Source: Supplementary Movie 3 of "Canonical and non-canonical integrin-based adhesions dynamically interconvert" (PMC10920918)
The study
The authors use live imaging of cultured C2C12 mouse myoblasts to ask how different adhesions containing αVβ5 integrin relate to one another: canonical focal adhesions, which contain paxillin, and non-canonical adhesions, which lack focal adhesion proteins and include reticular adhesions and retraction fibers.

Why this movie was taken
It follows β5 integrin-positive migratory retraction fibers left behind by a migrating cell. The cells stably express β5 integrin-iRFP (integrin), eBFP2-paxillin (focal adhesion marker) and mCherry-F-tractin (F-actin), and were grown for 48 h before confocal imaging. Layout: integrin top left, paxillin top right, F-tractin bottom left, merge bottom right; in the merge, integrin appears magenta, F-tractin blue and paxillin apparently green (pale where signals overlap). The white box marks the same region of interest in every panel. One frame per 5 min; the printed clock runs from 0 to 35 min (the supplement states 30 min). Scale bar 10 µm.

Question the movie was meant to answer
What happens over time to the integrin, paxillin and F-actin signals in the boxed region, and how do they relate to one another and to the cell edge?

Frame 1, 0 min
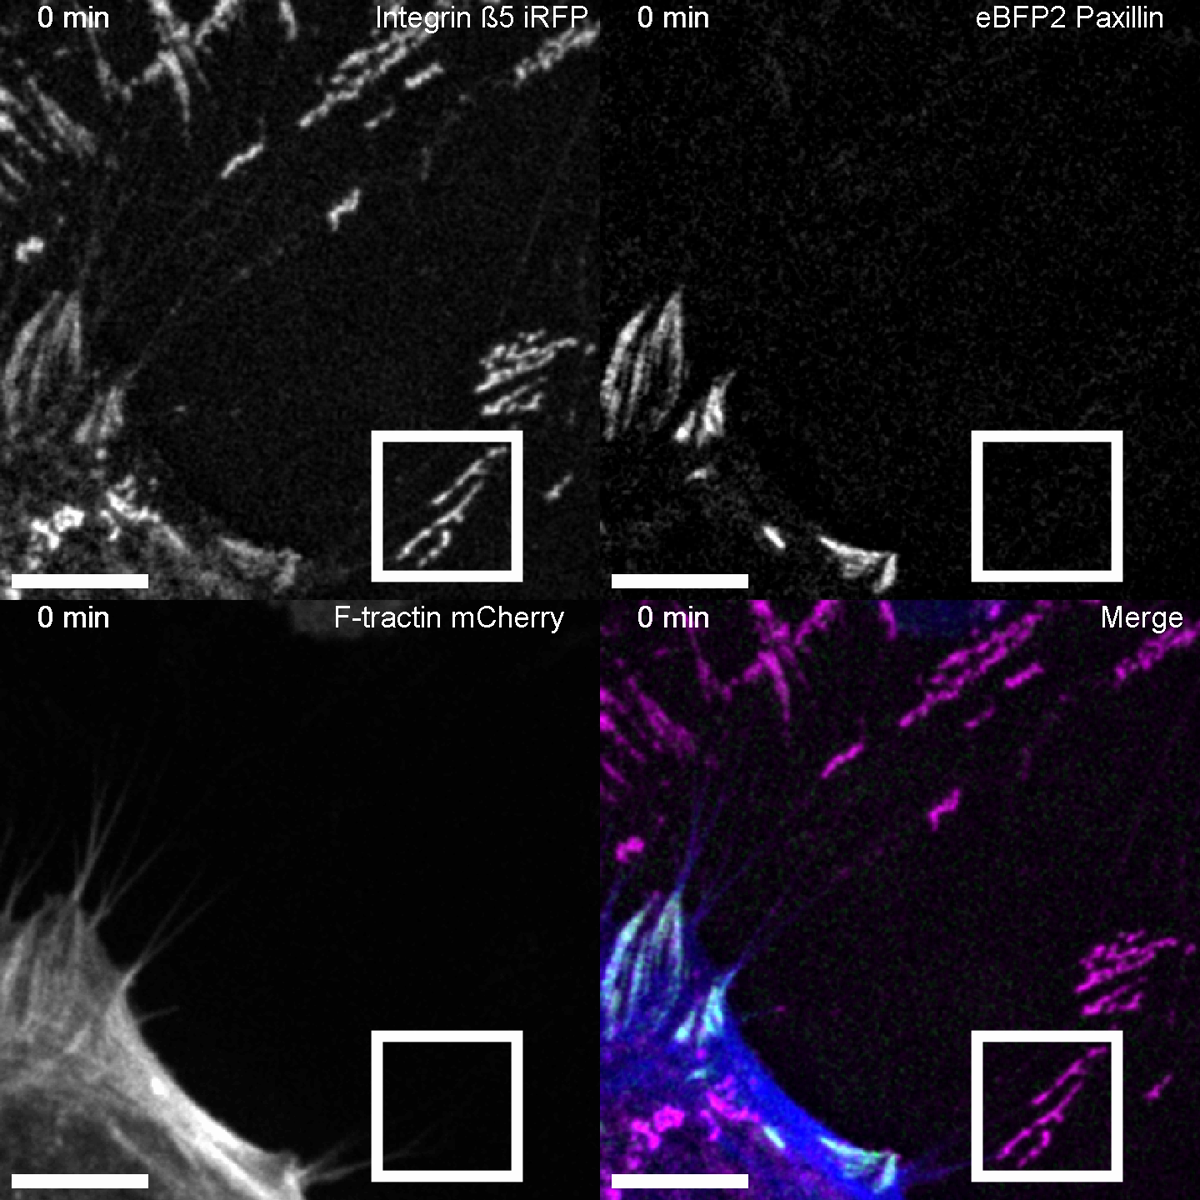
This C2C12 myoblast grips its substrate through αVβ5 integrin, a transmembrane receptor for vitronectin. In focal adhesions, talin and paxillin gather on the integrin tails and couple them to contractile actin. From other work, αVβ5 also forms reticular adhesions that lack this machinery and associate with clathrin adaptors. When a cell withdraws, attached membrane is drawn out into retraction fibers. The movie asks whether integrin left in such places stays inert or can change its partners.

At the start, both kinds of adhesion are present. Along the cell's concave, actin-rich border, elongated focal adhesions carry integrin and paxillin together, anchoring the corners between which the edge is probably under tension. Deeper under the cell, integrin clumps with little paxillin are probably reticular adhesions. Thin F-actin-containing fibers run outward from the corners, some continuing as faint integrin lines toward bright streaks well beyond the edge.

The boxed streaks hold strong integrin but no detectable paxillin, and F-tractin is at most a faint strand reaching over from the nearest corner. Their alignment with that strand suggests they mark the cell's earlier footprint, still tethered to it, though a single frame cannot show the retraction itself.

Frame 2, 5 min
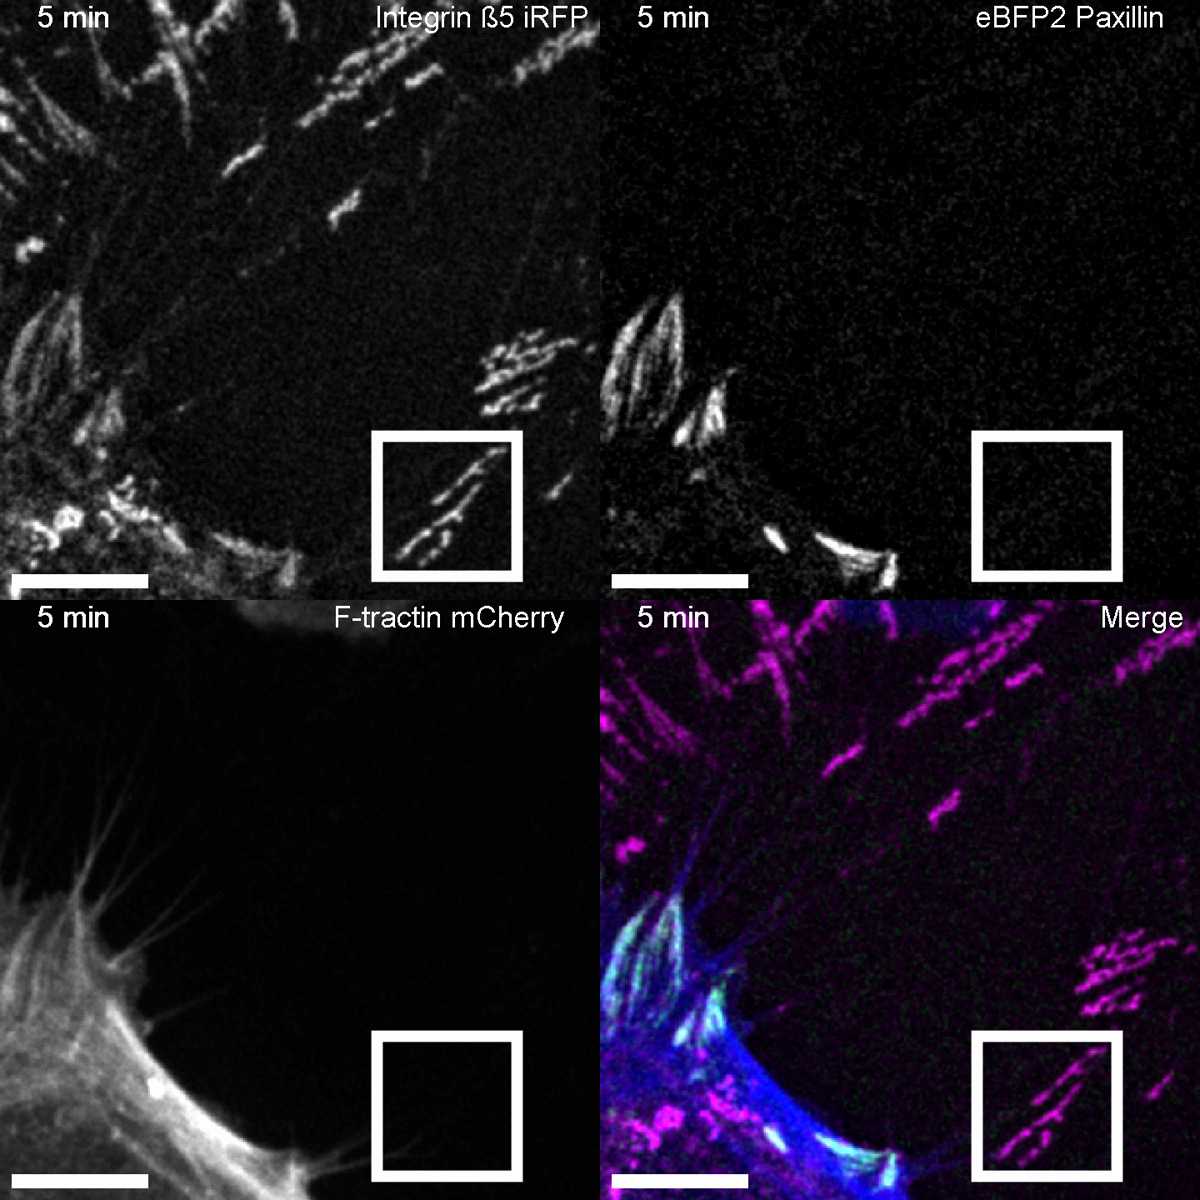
The cell begins to push outward locally while the integrin it left outside stays in place. At the corner between the two large focal adhesion groups, a small, rounded F-tractin-containing bulge now extends past the adhesions, probably a lamellipodium driven by branched actin assembly. The paxillin-rich, integrin-poor tip at the outer end of the adhesions there was already present at the start and has hardly changed, so the bulge has not visibly built a new adhesion. Along the concave border between the corners, the edge and its actin bundle hardly move, as expected if stable adhesions hold it under tension.

The boxed streaks keep their shape, position and approximate integrin brightness, and still lack detectable paxillin. Integrin there is evidently held on the substrate without detectable paxillin, and with little or no F-actin, for at least five minutes. The protruding edge has not reached them, so whether contact with the cell body would change their composition remains untested.

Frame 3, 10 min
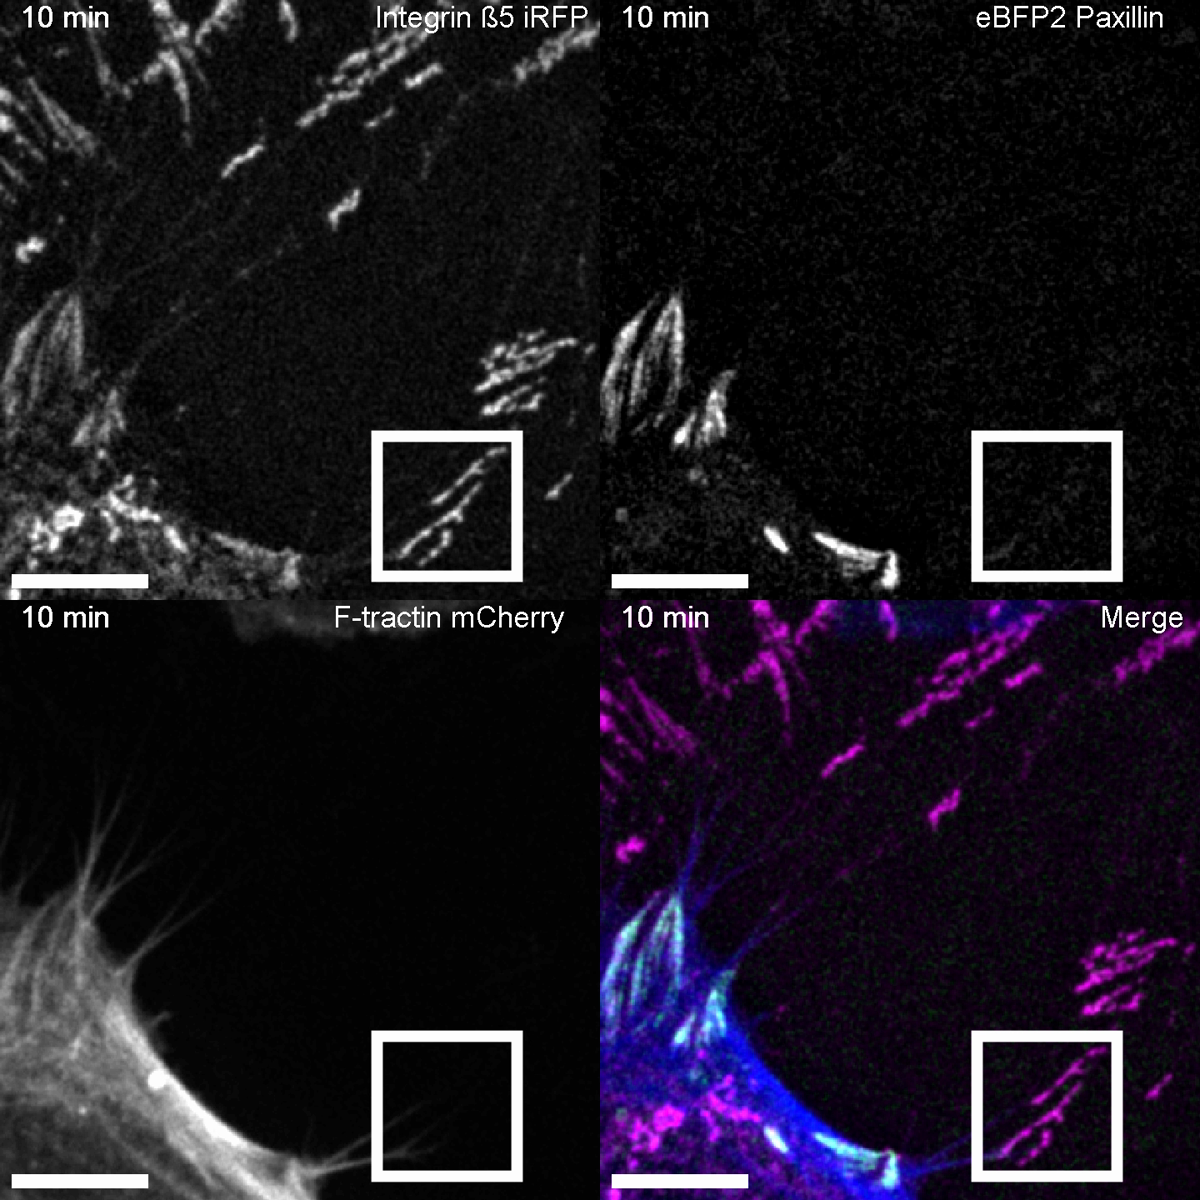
The cell now connects more actin to the integrin it had left outside. From the corner nearest the box, thin F-tractin strands have brightened about twofold and two or more reach into the box, along the path of the faint strand seen earlier. Actin is probably polymerizing along the existing retraction fibers, or new filopodia are using them as tracks; five-minute sampling cannot separate these. The main cell edge stays outside the box, so the contact is made by slender processes rather than a lamellipodium.

Inside the box, a very faint paxillin streak appears, barely above noise. It lies along one of these strands, starting just cell-ward of an integrin line and running onto that line's cell-facing end. If it persists, it would suggest that a focal adhesion protein is joining the end of integrin already in place as actin arrives, because the integrin streaks keep their pattern and brightness. The more distant streaks, without visible actin strands, stay paxillin-negative.

The bulge at the other corner has withdrawn, so that protrusion was transient and did not begin sustained advance.

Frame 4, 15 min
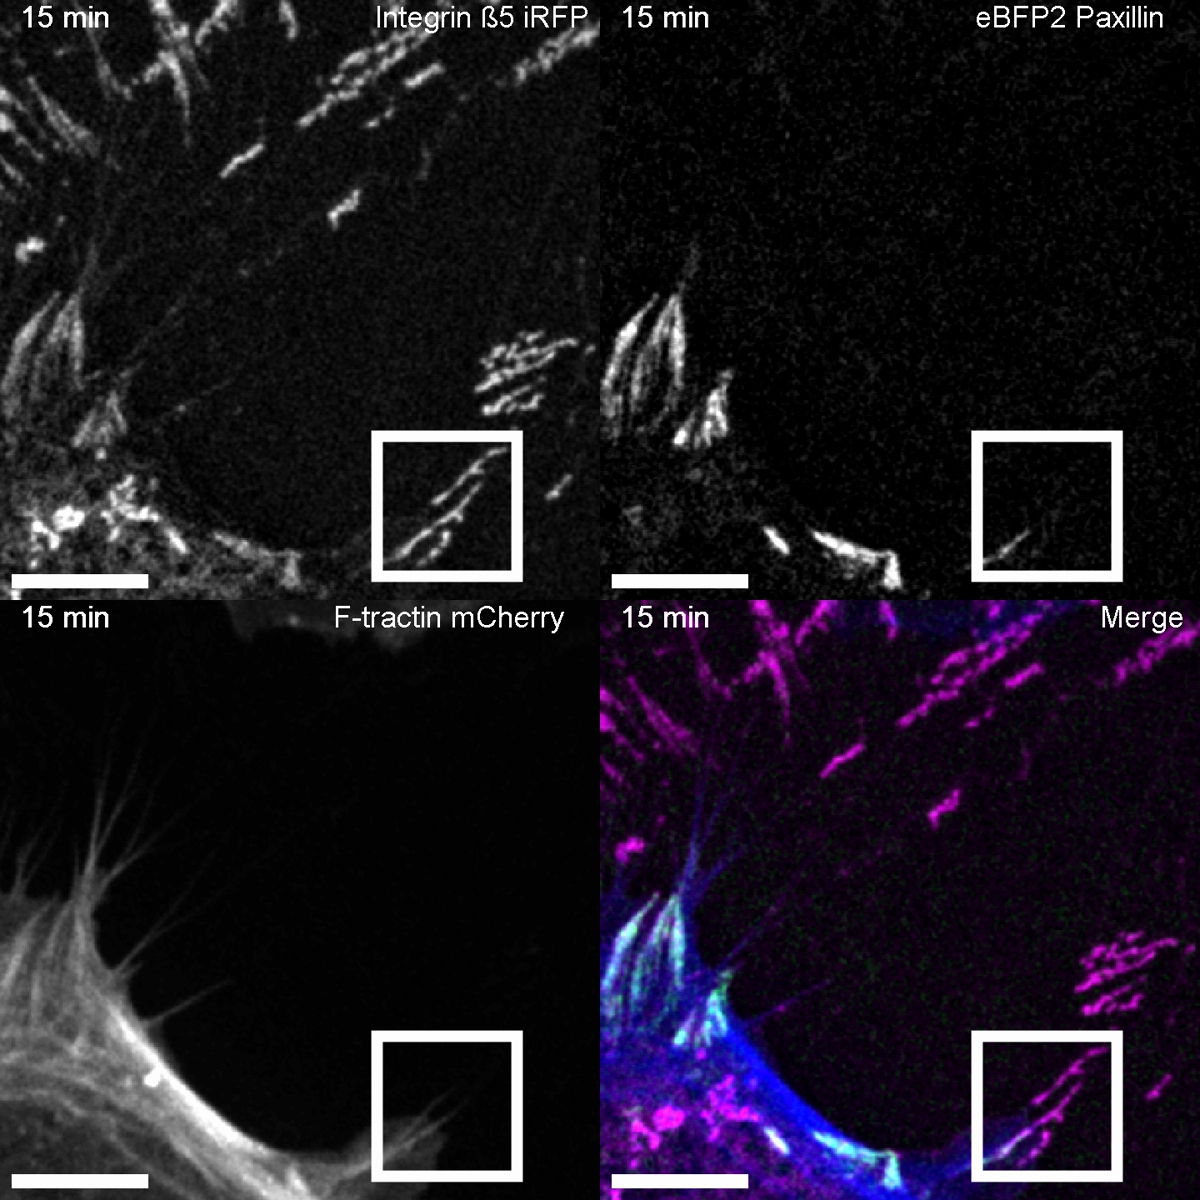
The cell now advances over the integrin it had left outside, and paxillin joins part of that integrin. A broad, F-tractin-containing sheet fills the gap between the nearest corner and the box and covers the box's cell-facing part, with thin actin strands projecting ahead of it. This is probably a lamellipodium pushed by branched actin, following the path the strands took five minutes ago.

The paxillin streak that was barely above noise is now distinct and longer, lying along the cell-facing part of one integrin line, which keeps its position and approximate brightness. So most of this paxillin is apparently being recruited to integrin already on the substrate. Only at the cell-facing end does the streak run just past the original line, along a thin new extension of integrin under 1 µm long. Talin may be engaging the integrin tails as actin becomes available, but it is not labelled here.

The outer parts of the boxed lines, and the neighbouring streaks the sheet has not reached, show little or no paxillin, so recruitment follows the returning cell. Because actin strands preceded the sheet, this frame cannot say which of them triggers it. At the cell's far corner, faint paxillin also appears along a fiber that already carried weak integrin and has gained F-tractin over the last ten minutes.

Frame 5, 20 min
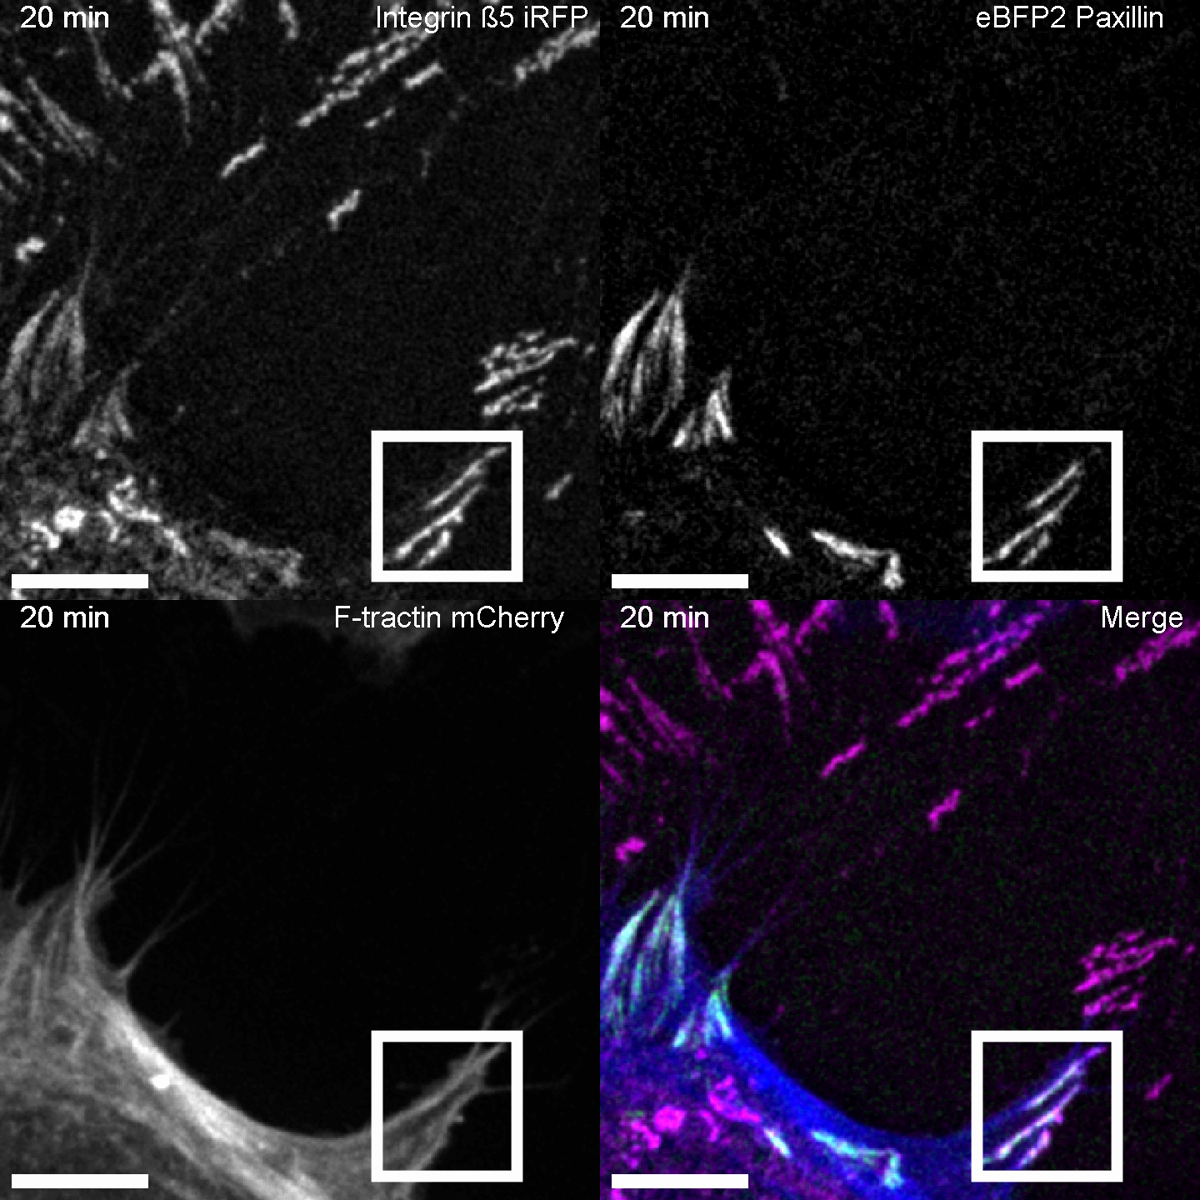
The cell is converting most of the boxed retraction-fiber integrin into adhesions of focal adhesion type. Paxillin has spread in five minutes from a single short streak to two long lines plus shorter pieces, following integrin lines that were already there. The F-tractin-containing protrusion has moved through the box along these lines and now contains aligned actin strands, so actin and paxillin have advanced together. The integrin lines stay in place but look less beaded and about a fifth wider, with gaps between beads filling in, whereas integrin in the neighbouring cluster does not change. Some integrin from the returning cell is probably joining them, although part of the added signal may simply come from the membrane now lying over the lines.

The outermost tip of the line nearest the concave border remains integrin-rich and paxillin-poor, so recruitment still runs from the cell outward. Wispy F-tractin strands now extend past the box and reach the neighbouring integrin cluster and, very faintly, a small integrin streak beyond the box; neither shows detectable paxillin. Brief contact by thin strands may therefore be insufficient, or paxillin may simply lag behind actin.

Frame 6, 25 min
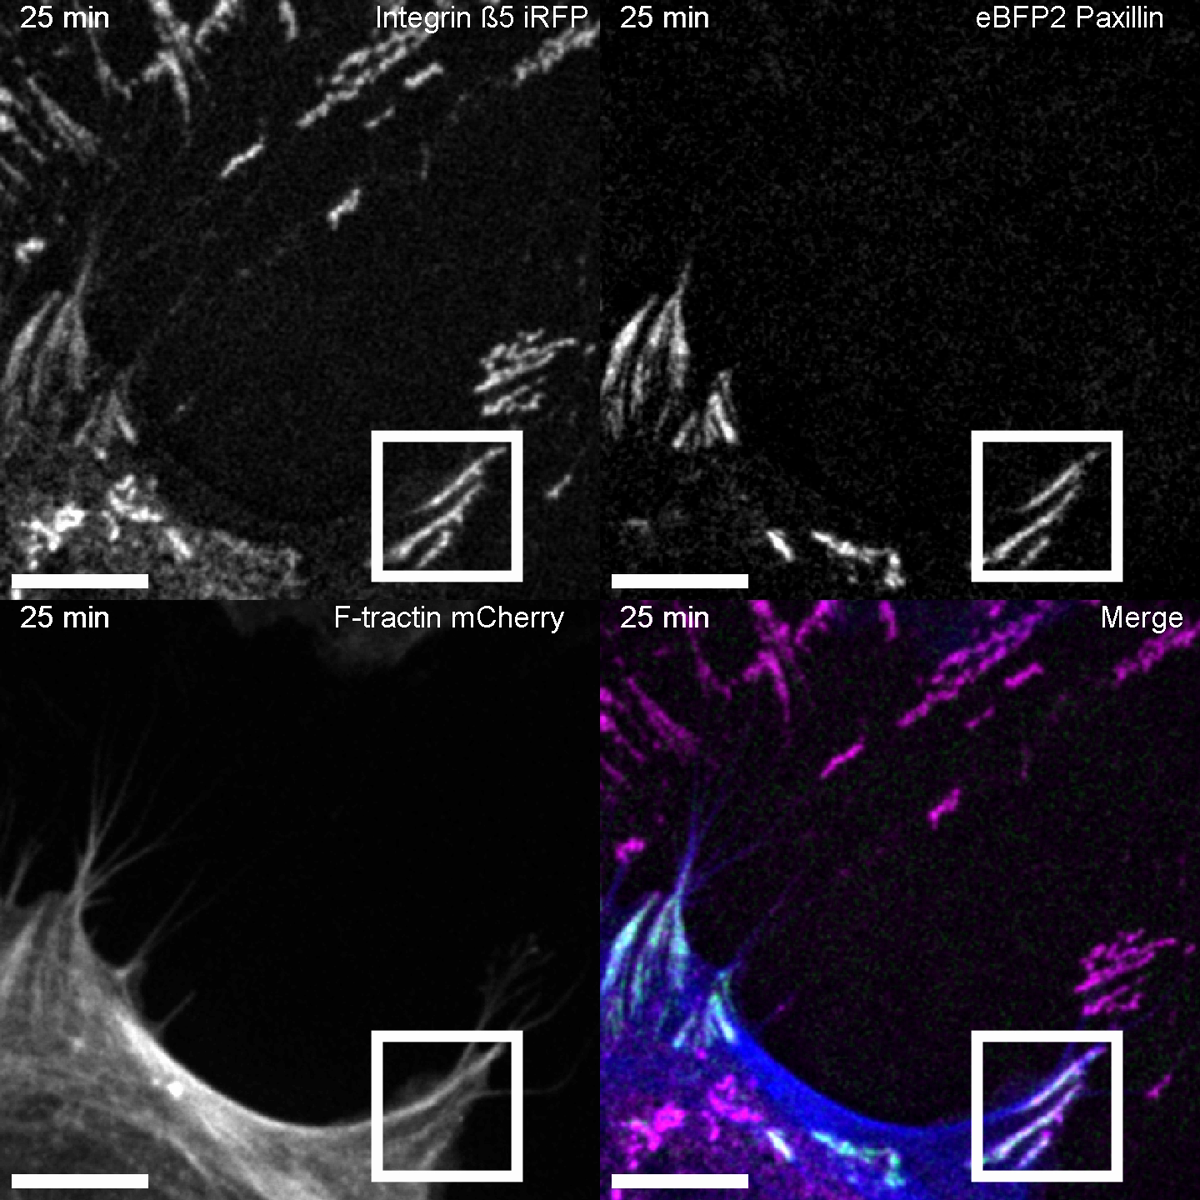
The cell is strengthening the actin cable that ties the converted integrin lines to its contractile cortex. Five minutes ago the bundle lining the concave border was thin and dim as it ran into the box; it is now clearly brighter there and merges with the strands along the integrin–paxillin lines. Such an arrangement would load the lines, probably through talin, and could favour further paxillin recruitment, although neither force nor talin is measured. The concave border near the box has itself moved outward by almost 1 µm, so the cell is still advancing behind this anchorage.

Paxillin has extended onto about half of the outermost tip of the line nearest the border, which was integrin-rich and paxillin-poor before. That line's outer end stays in place, so conversion has spread outward along integrin that was already there. Its cell-facing end has lengthened, so the adhesion is also gaining some integrin on the side of the cell.

Beyond the box, thin branching F-tractin strands have become clearer over the neighbouring integrin cluster, yet that cluster still shows no detectable paxillin. Such contact has therefore not converted it within about five minutes. Since the first faint paxillin in the box accompanied strands alone, the amount or bundling of actin may matter more than whether a broad sheet is present.

